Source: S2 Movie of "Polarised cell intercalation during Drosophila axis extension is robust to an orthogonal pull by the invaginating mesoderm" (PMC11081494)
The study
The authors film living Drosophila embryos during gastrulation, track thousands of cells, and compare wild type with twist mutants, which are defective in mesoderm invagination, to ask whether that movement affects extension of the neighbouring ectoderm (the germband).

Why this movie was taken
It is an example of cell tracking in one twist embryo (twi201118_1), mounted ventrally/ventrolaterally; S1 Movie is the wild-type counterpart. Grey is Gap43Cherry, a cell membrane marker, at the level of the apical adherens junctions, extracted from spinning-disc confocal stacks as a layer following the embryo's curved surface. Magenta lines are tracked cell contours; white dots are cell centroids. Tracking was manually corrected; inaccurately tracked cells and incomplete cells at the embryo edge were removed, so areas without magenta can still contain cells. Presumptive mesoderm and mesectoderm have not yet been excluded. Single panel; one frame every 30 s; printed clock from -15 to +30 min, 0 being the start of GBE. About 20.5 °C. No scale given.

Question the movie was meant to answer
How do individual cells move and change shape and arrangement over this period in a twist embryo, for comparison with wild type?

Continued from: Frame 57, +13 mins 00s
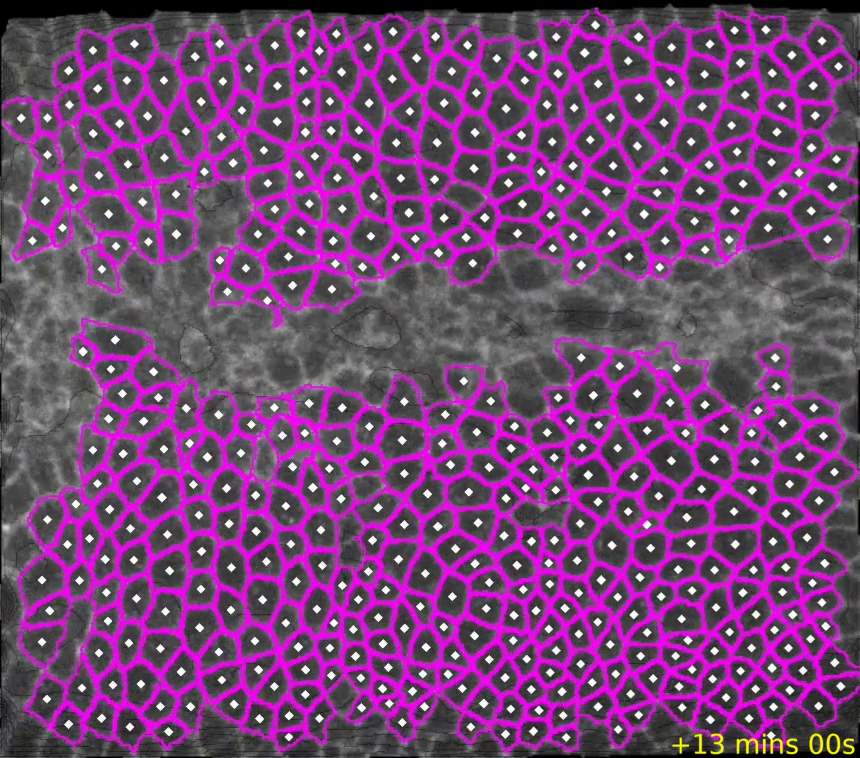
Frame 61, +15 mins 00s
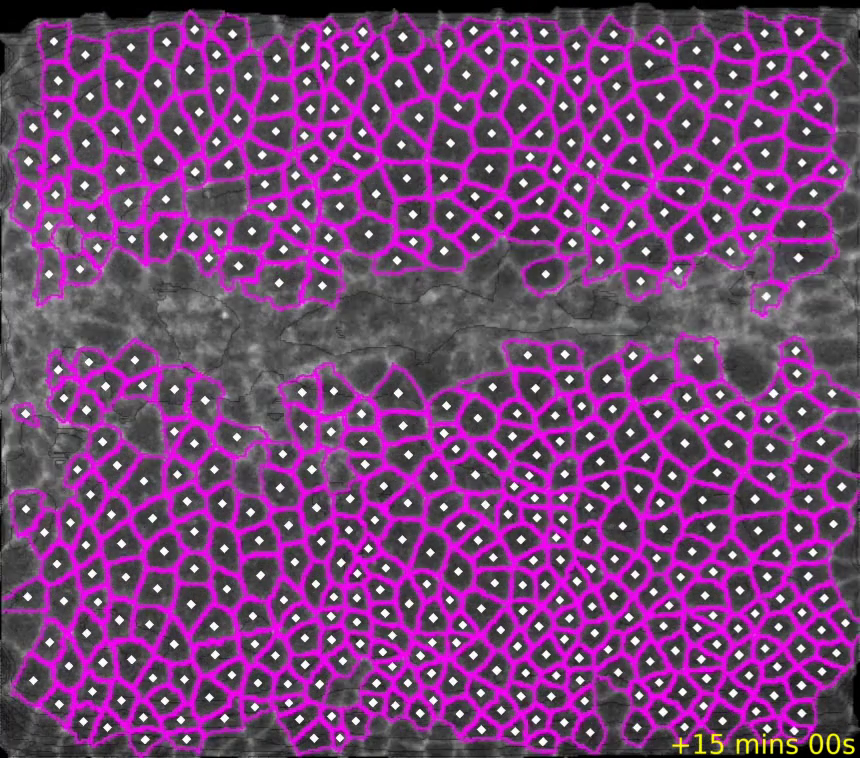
The germband keeps lengthening at both ends, at about 3% per minute: cells at the fast end advance by 0.8 to 0.9 of a cell diameter and those at the opposite end retreat by a third or more. Extension has therefore not stalled beside an uninvaginated ventral band. Convergence is now strong. In one flank the outer rows move inward by a whole cell diameter and the rows beside the band by half, so it narrows at about 3% per minute; the other flank narrows by about 2% per minute. Oriented intercalation drives much of this: at several sites head-to-tail neighbours shrink their shared junction to a point and a new junction opens between the cells on either side, and no exchange of the opposite sense is found. The flanks also close on the band, which begins to narrow again after holding its width for several minutes.

Columns of small apices cross the flanks beside larger cells and persist. Extension may be locally uneven there, perhaps because of segmental patterning, which this membrane marker cannot test.

The ventral band remains a blurred Gap43Cherry field without a closed furrow, and the spindle-shaped apex can no longer be followed confidently. Broad marginal cells stay at the surface, and some regain contours, so their tracking gaps do not show ingression.

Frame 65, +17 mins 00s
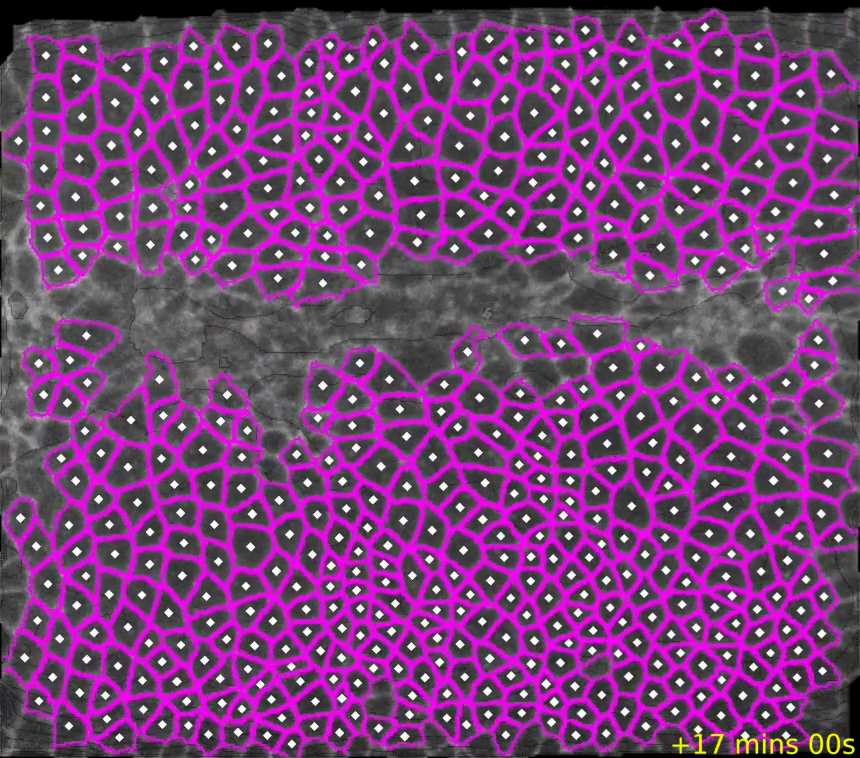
The germband converges as it extends, now in both flanks. Cells at the fast end advance by about two-thirds of a cell diameter along the head-to-tail axis and those at the opposite end retreat by a quarter to a third, so lengthening has eased to about 2.4% per minute. In one flank the outer rows move inward by a third of a cell while rows beside the band hardly move. In the other, outer rows move inward by more than a cell diameter and inner rows by about half. Each flank therefore narrows by 2–3% per minute, which embryo rolling cannot produce. Its apices stay mostly compact, and more neighbour exchanges are completed, nearly all separating head-to-tail neighbours, so intercalation now carries most of the lengthening.

The ventral band narrows a little as the flanks close on it. Broad cells along both band margins stay at the surface, several long along the head-to-tail axis, probably stretched by extension. The band interior remains a haze of small Gap43Cherry outlines without a closed furrow. Brief tracking gaps in the flank recover contours, so they do not show ingression.

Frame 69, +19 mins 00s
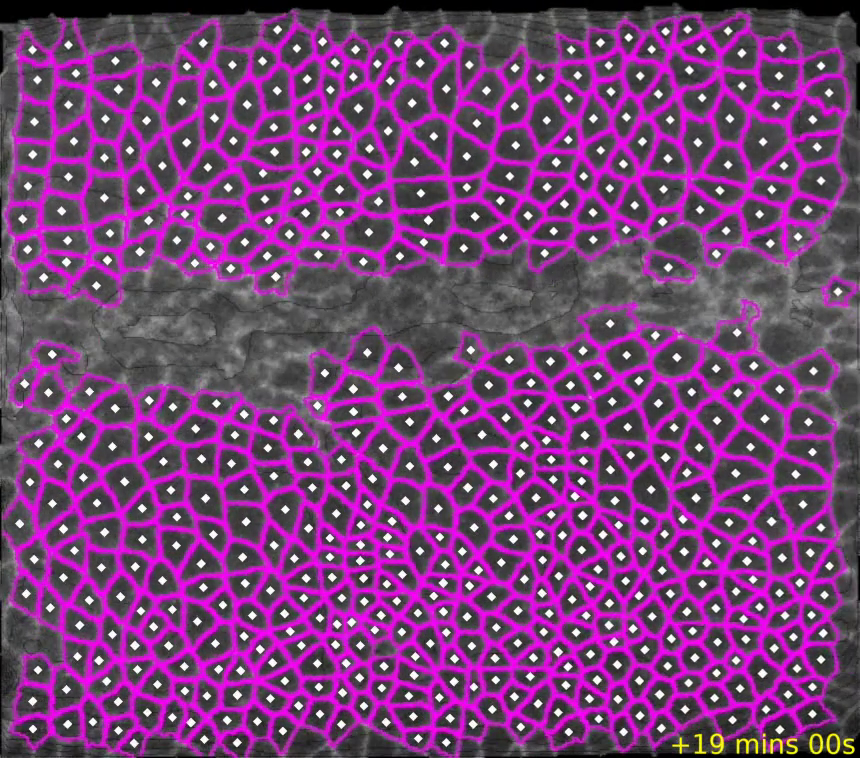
The germband keeps extending and converging beside the uninternalised ventral band. Cells at the fast end advance by 0.7 to 0.8 of a cell diameter along the head-to-tail axis and those at the other end retreat by about a third, so lengthening runs at about 2.5% per minute. The outer rows of both flanks move inward from opposite sides, by about 0.4 of a cell in one and a full cell in the other, roughly twice as far as the rows beside the band. Both flanks therefore narrow. Exchanges continue almost entirely in one sense, with head-to-tail neighbours parting, so oriented intercalation is the main way the flanks change shape.

The converging flanks now squeeze the ventral band, most at the slow end, where the distance between them falls by nearly a fifth. Its interior remains a haze of Gap43Cherry without a closed furrow. In the slower half, one ragged margin becomes a smoother row of small, compact apices, probably tightening junctions at the ectoderm edge, though dropped tracks contribute. In the faster half, broad marginal apices persist at the surface even where contours are lost.

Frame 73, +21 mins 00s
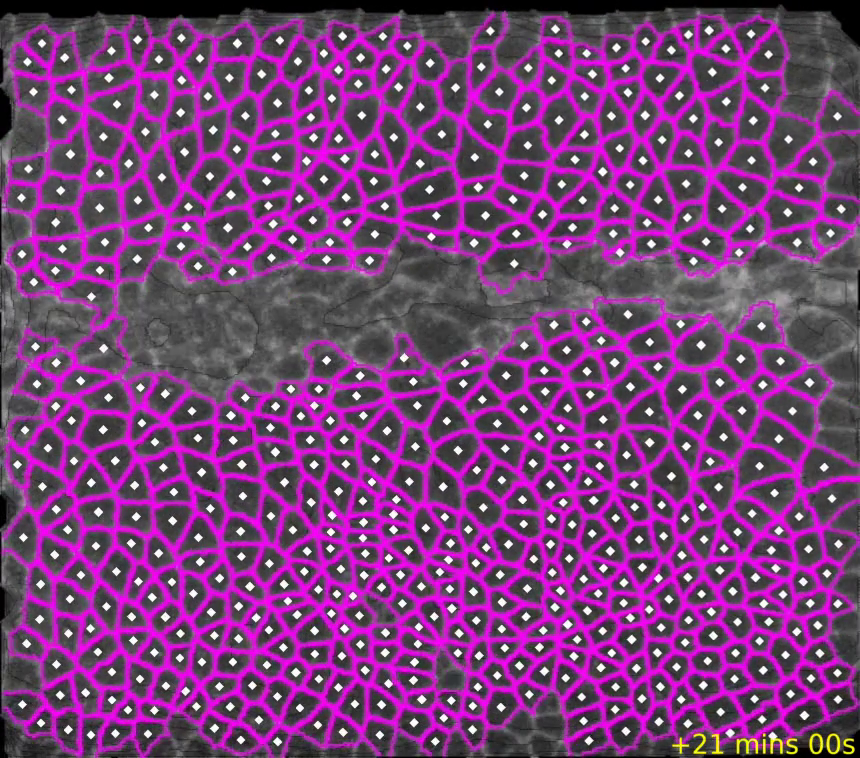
The germband keeps extending, and the uninternalised ventral band keeps narrowing as it lengthens. Fast-end cells advance about 0.8 of a cell diameter along the head-to-tail axis, while slow-end cells retreat by up to a quarter, so lengthening is about 2.3% per minute.

Convergence is clearest at the slow end, where one flank moves inward by about 0.4 of a cell and the other by 0.8, and tracked contours bridge the band by +21 min. The bridge is one thin, ragged outline, and the earlier one beside the broad apex was temporary, so it is weak evidence that the margins are meeting. In the faster half, one flank moves inward by about half a cell, while the opposite margin stays put.

Neighbour exchange is at its most frequent so far, and every exchange that can be followed separates head-to-tail neighbours and joins cells across them. Small, blurred Gap43Cherry outlines persist inside the band without a closed furrow. Passive squeezing by the intercalating ectoderm therefore fits better than late invagination. Broad marginal cells regain contours, confirming they stayed at the surface.

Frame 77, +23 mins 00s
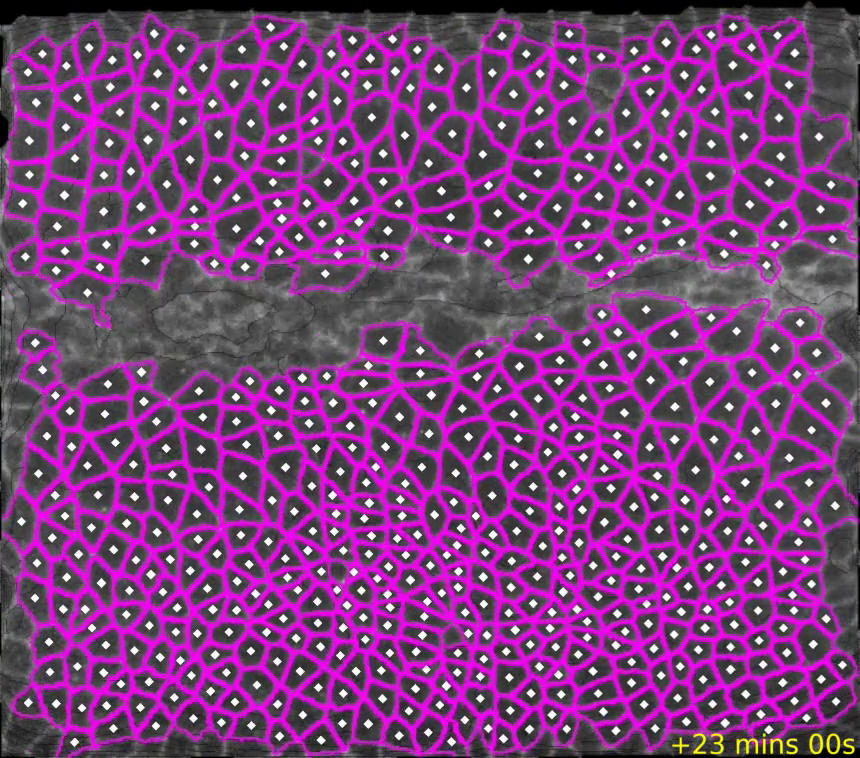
The germband keeps extending, but the stretch is now almost entirely one-sided. Fast-end cells advance by about 0.85 of a cell diameter along the head-to-tail axis, mid-sheet cells by about a third, and slow-end cells have stopped retreating. The gradient still amounts to roughly 2% lengthening per minute, so sheet drift alone cannot explain it. Neighbour exchange stays frequent in both flanks, and almost all of it separates head-to-tail neighbours, so intercalation continues to drive the extension.

Convergence continues from both sides. One flank moves toward the ventral band by about 0.7 of a cell at the slow end, and the other shifts slightly to meet it. At the fast end the band narrows to a thin strip between broad marginal apices. One of these lengthens modestly along the axis; its neighbour becomes pointed, probably drawn out by extension, though contour correction could contribute.

Last interval's bridge of apices at the slow end breaks by +22 min, so the margins have not met there. Blurred Gap43Cherry outlines persist in the band without a closed furrow, which still favours squeezing over internalisation.

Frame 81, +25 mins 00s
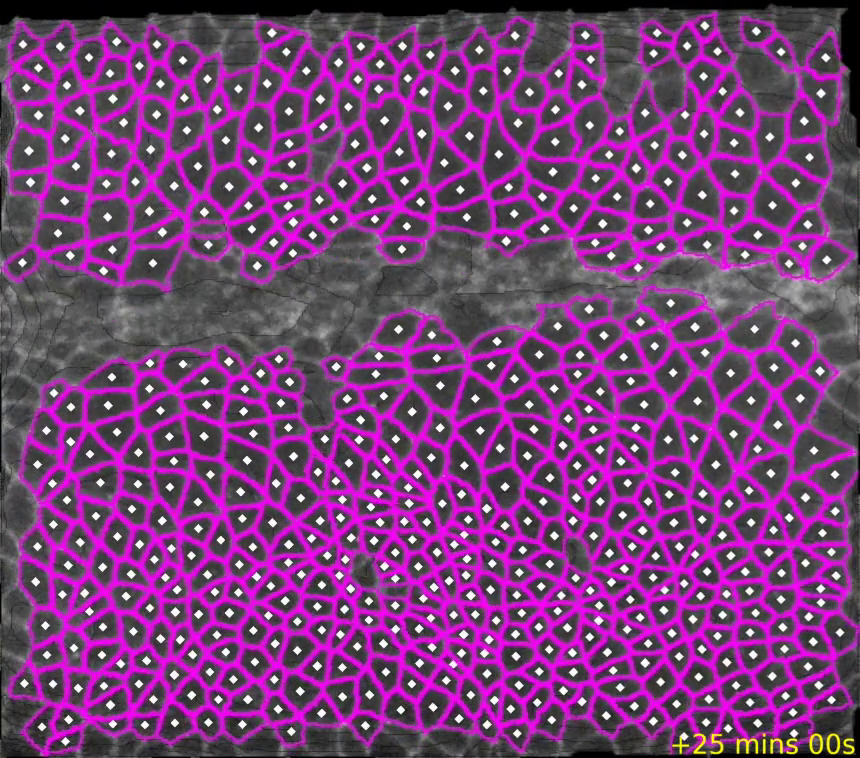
The germband keeps extending while both flanks converge on the uninternalised ventral band. Slow-end cells barely move along the head-to-tail axis, mid-sheet cells advance by a quarter to half a cell diameter and fast-end cells by about three-quarters, so lengthening is a little under 2% per minute, about half its fastest rate.

Convergence is strongest at the slow end, where one flank moves inward by a third of a cell and the other by half. Within each flank outer rows move farther than rows beside the band, so each narrows as well as squeezing the band. Exchanges between neighbours continue, mostly in the broader flank, and those that can be followed all part head-to-tail neighbours. Apices are not lengthening along the axis any more, so intercalation accounts for essentially all of the extension.

At the fast end, marginal contours briefly touch across the band near +24.5 min, then separate, and blurred Gap43Cherry outlines remain with no closed furrow. The pointed marginal cell loses its long tip within one 30-s step, so contour error now explains that shape better than stretching. New tracking gaps in the flanks still contain visible cells, so they do not show ingression.

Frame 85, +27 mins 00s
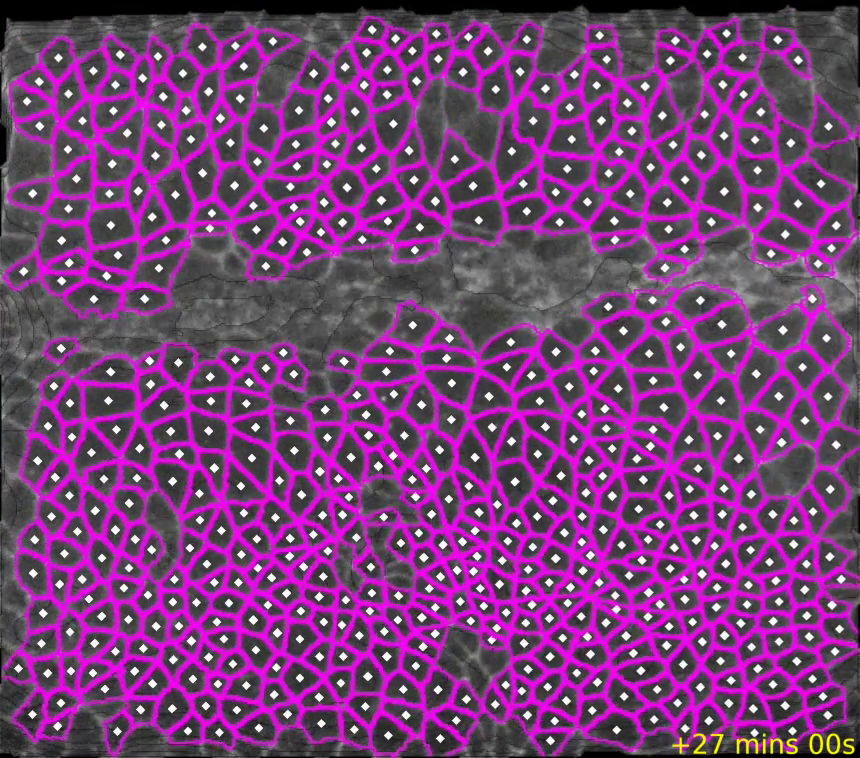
The germband keeps extending, at between 1.5 and 2% per minute, and still converges beside an uninternalised ventral band. Slow-end cells stay put or edge back, mid-sheet cells advance by about a quarter to a third of a cell diameter and fast-end cells by about three-quarters. In one flank, outer rows move inward by about half a cell and rows beside the band by much less, so this flank narrows. Neighbour exchanges are still completed there, all separating head-to-tail neighbours, which is the intercalation that narrows it.

At the fast end, marginal contours bridge the band in two places by +26.5 min but separate by +27 min. This repeats the earlier transient contacts, so the ventral margins have not sealed. Blurred Gap43Cherry outlines persist between them.

New gaps in the flanks still contain membranes, so they do not show ingression. Some hold broad, rounded apices. Cycle-14 divisions are known to occur in patterned groups of cells, the mitotic domains (PMC9262390), and rounding could defeat tracking, but I see no clear division.

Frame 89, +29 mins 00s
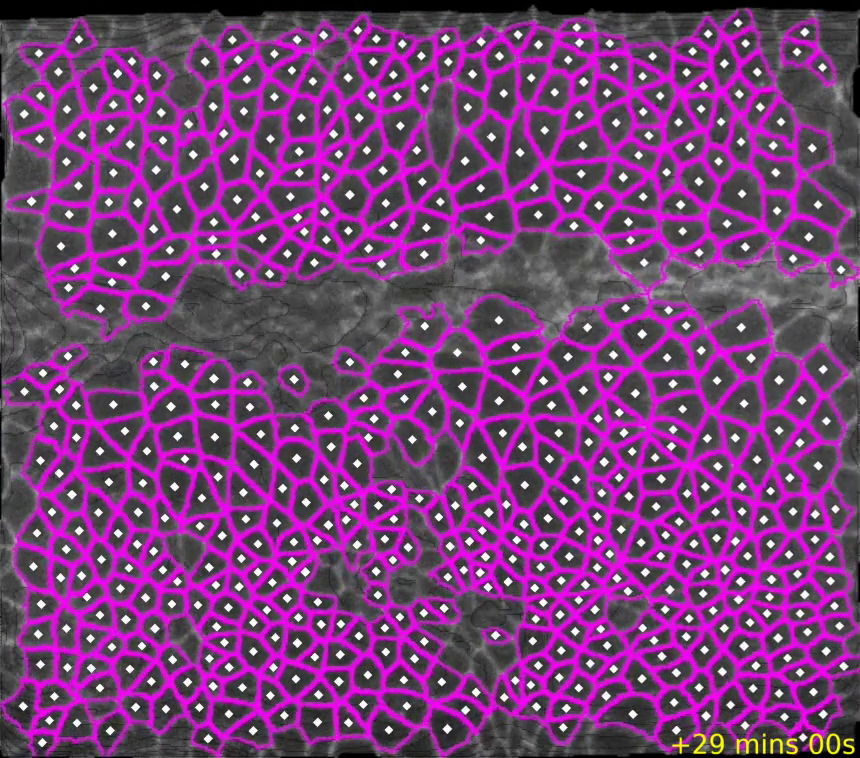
The germband is still extending, but slowly by its own standards: about 1.4% per minute in one flank and 1.9% in the other, roughly half the rate of its fastest phase. This continues a gradual decline rather than marking a sudden slowdown. Slow-end cells stay almost still along the head-to-tail axis, mid-sheet cells advance by about a quarter of a cell diameter and fast-end cells by about 0.6 to 0.7. Convergence is weaker and one-sided: at the slow end, one flank moves inward by about 0.4 of a cell, while the opposite margin barely moves. Intercalation continues all the same, and nearly every exchange that can be followed separates head-to-tail neighbours.

At the fast end, a marginal contact across the ventral band lasts from +28 to +29 min, longer than earlier ones. Its contour is reassigned from a small cell to a larger, pointed one, so sealing remains unproven. Blurred Gap43Cherry outlines persist elsewhere in the band, without a closed furrow.

Some broad flank apices regain contours without clear division, while a new gap still contains membranes.

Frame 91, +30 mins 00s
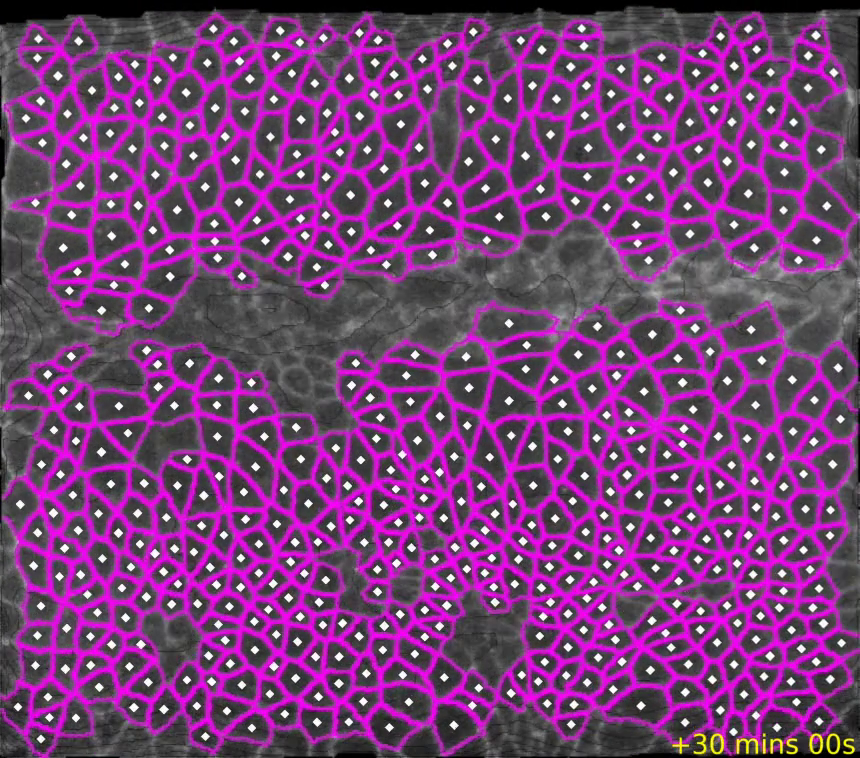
The germband is still lengthening as the movie ends, at about 1.4 to 2% per minute. Over this minute, slow-end cells barely move along the head-to-tail axis, mid-sheet cells advance by about a tenth of a cell diameter and fast-end cells by a third to nearly half. One minute is too short to show further slowing. Outer rows of both flanks move inward by about a tenth of a cell and inner rows hardly at all, so convergence continues weakly.

In one flank, many junctions meet at nearly one vertex in all three frames. This resembles a multicellular rosette, a known intercalation intermediate; it does not resolve, though simpler exchanges are finishing elsewhere in the flank, again by parting head-to-tail neighbours.

The marginal contact across the ventral band retracts by +30 min, so it was transient too. Rounded apices that lose contours beside the slower half stay visible at the surface. After half an hour, the ventral cells have formed no closed furrow. The ectoderm has nevertheless extended to about 1.7 times its starting length, and its cells end about as compact as they began, so rearrangement rather than lasting cell stretching accounts for the change.

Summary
In wild type, Twist-dependent apical constriction folds the mesoderm inward and stretches the neighbouring ectoderm, which then extends by polarised intercalation and posterior midgut pull. In this twist embryo, the sheet starts as compact, similar apices (−15 min). From about −6 min, apices become uneven across the sheet, and after about −1 min tiny ones concentrate in a central band, probably mesoderm contracting without holding its gains. From −6 to +8 min the flanks draw inward and the ventral zone narrows by about a quarter, without narrowing of the flanks: a weak residual pull. No closed furrow forms.

Between +5 and +8 min, the band loses its flat junctional pavement, probably as cells crowd, tilt or sink unevenly. Lengthening is detectable from about +2 min, reaches 2% per minute by +6, peaks near 3.5% at +10 to +13 and declines gradually to 1.4–2% by the end. At first the ectoderm cells themselves stretch, most at the fast end, as a posterior pull would produce. From about +9 min the flanks narrow and oriented neighbour exchange takes over, and from +13 to +25 the converging flanks squeeze the band further, to about half its starting width. Contacts across the band break again.

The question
The movie answers this well for the ectoderm. Flank cells separate along the head-to-tail axis and converge across it, reaching about 1.7 times their starting length and two-thirds of their width by +30. Cell stretching accounts for most of the lengthening up to +9, about half from +9 to +15 and almost none after +21. Neighbour exchanges have no preferred sense before +5; afterwards about nine in ten separate head-to-tail neighbours (+13 to +29 most clearly).

In the wild-type counterpart, a furrow closes over by about 0 min and cells beside it become two to three times longer than wide; here flank cells stay compact. The wild-type embryo reaches 2% per minute a few minutes later but peaks at a similar rate. That is one embryo of each kind, so the delay is only suggestive. The companion myosin movie of this twist embryo shows myosin increasingly enriched on junctions between head-to-tail neighbours from about +3, which fits active intercalation. Posterior pull is inferred from the cell-stretch gradient, known elsewhere to need endoderm but not mesoderm invagination (PMC4636290). The ventral cells become largely untracked after +8, so their fate is not resolved.

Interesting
1. Columns of small apices cross the flanks beside larger cells (recognisable by +10, clear at +15 and +21). They could mark segmentally patterned contractility; in wild type, myosin-rich boundaries form at parasegment borders and within parasegments (PMC4915814). I am fairly sure they exist, but unsure of the cause; surface curvature may contribute. Test: image myosin with an Engrailed or Even-skipped reporter, and measure their spacing in several embryos.

2. One broad ventral apex persists among crowded neighbours (+1, +5), then seems to lengthen along the head-to-tail axis as its outline fades (+11 to +13). It may be a weakly contractile cell stretched passively by extension. Confidence is low to moderate, since partial sinking could give the same shape. Test: film myosin, cut nearby junctions by laser and view cross-sections.

3. Rounded apices lose tracking in and beside the slower half of the band late on (+27 to +30). They could be entering mitosis, which might locally soften or disrupt the epithelium. Confidence is low because no division is visible. Test: add a histone marker and compare with string mutants, which block these divisions.

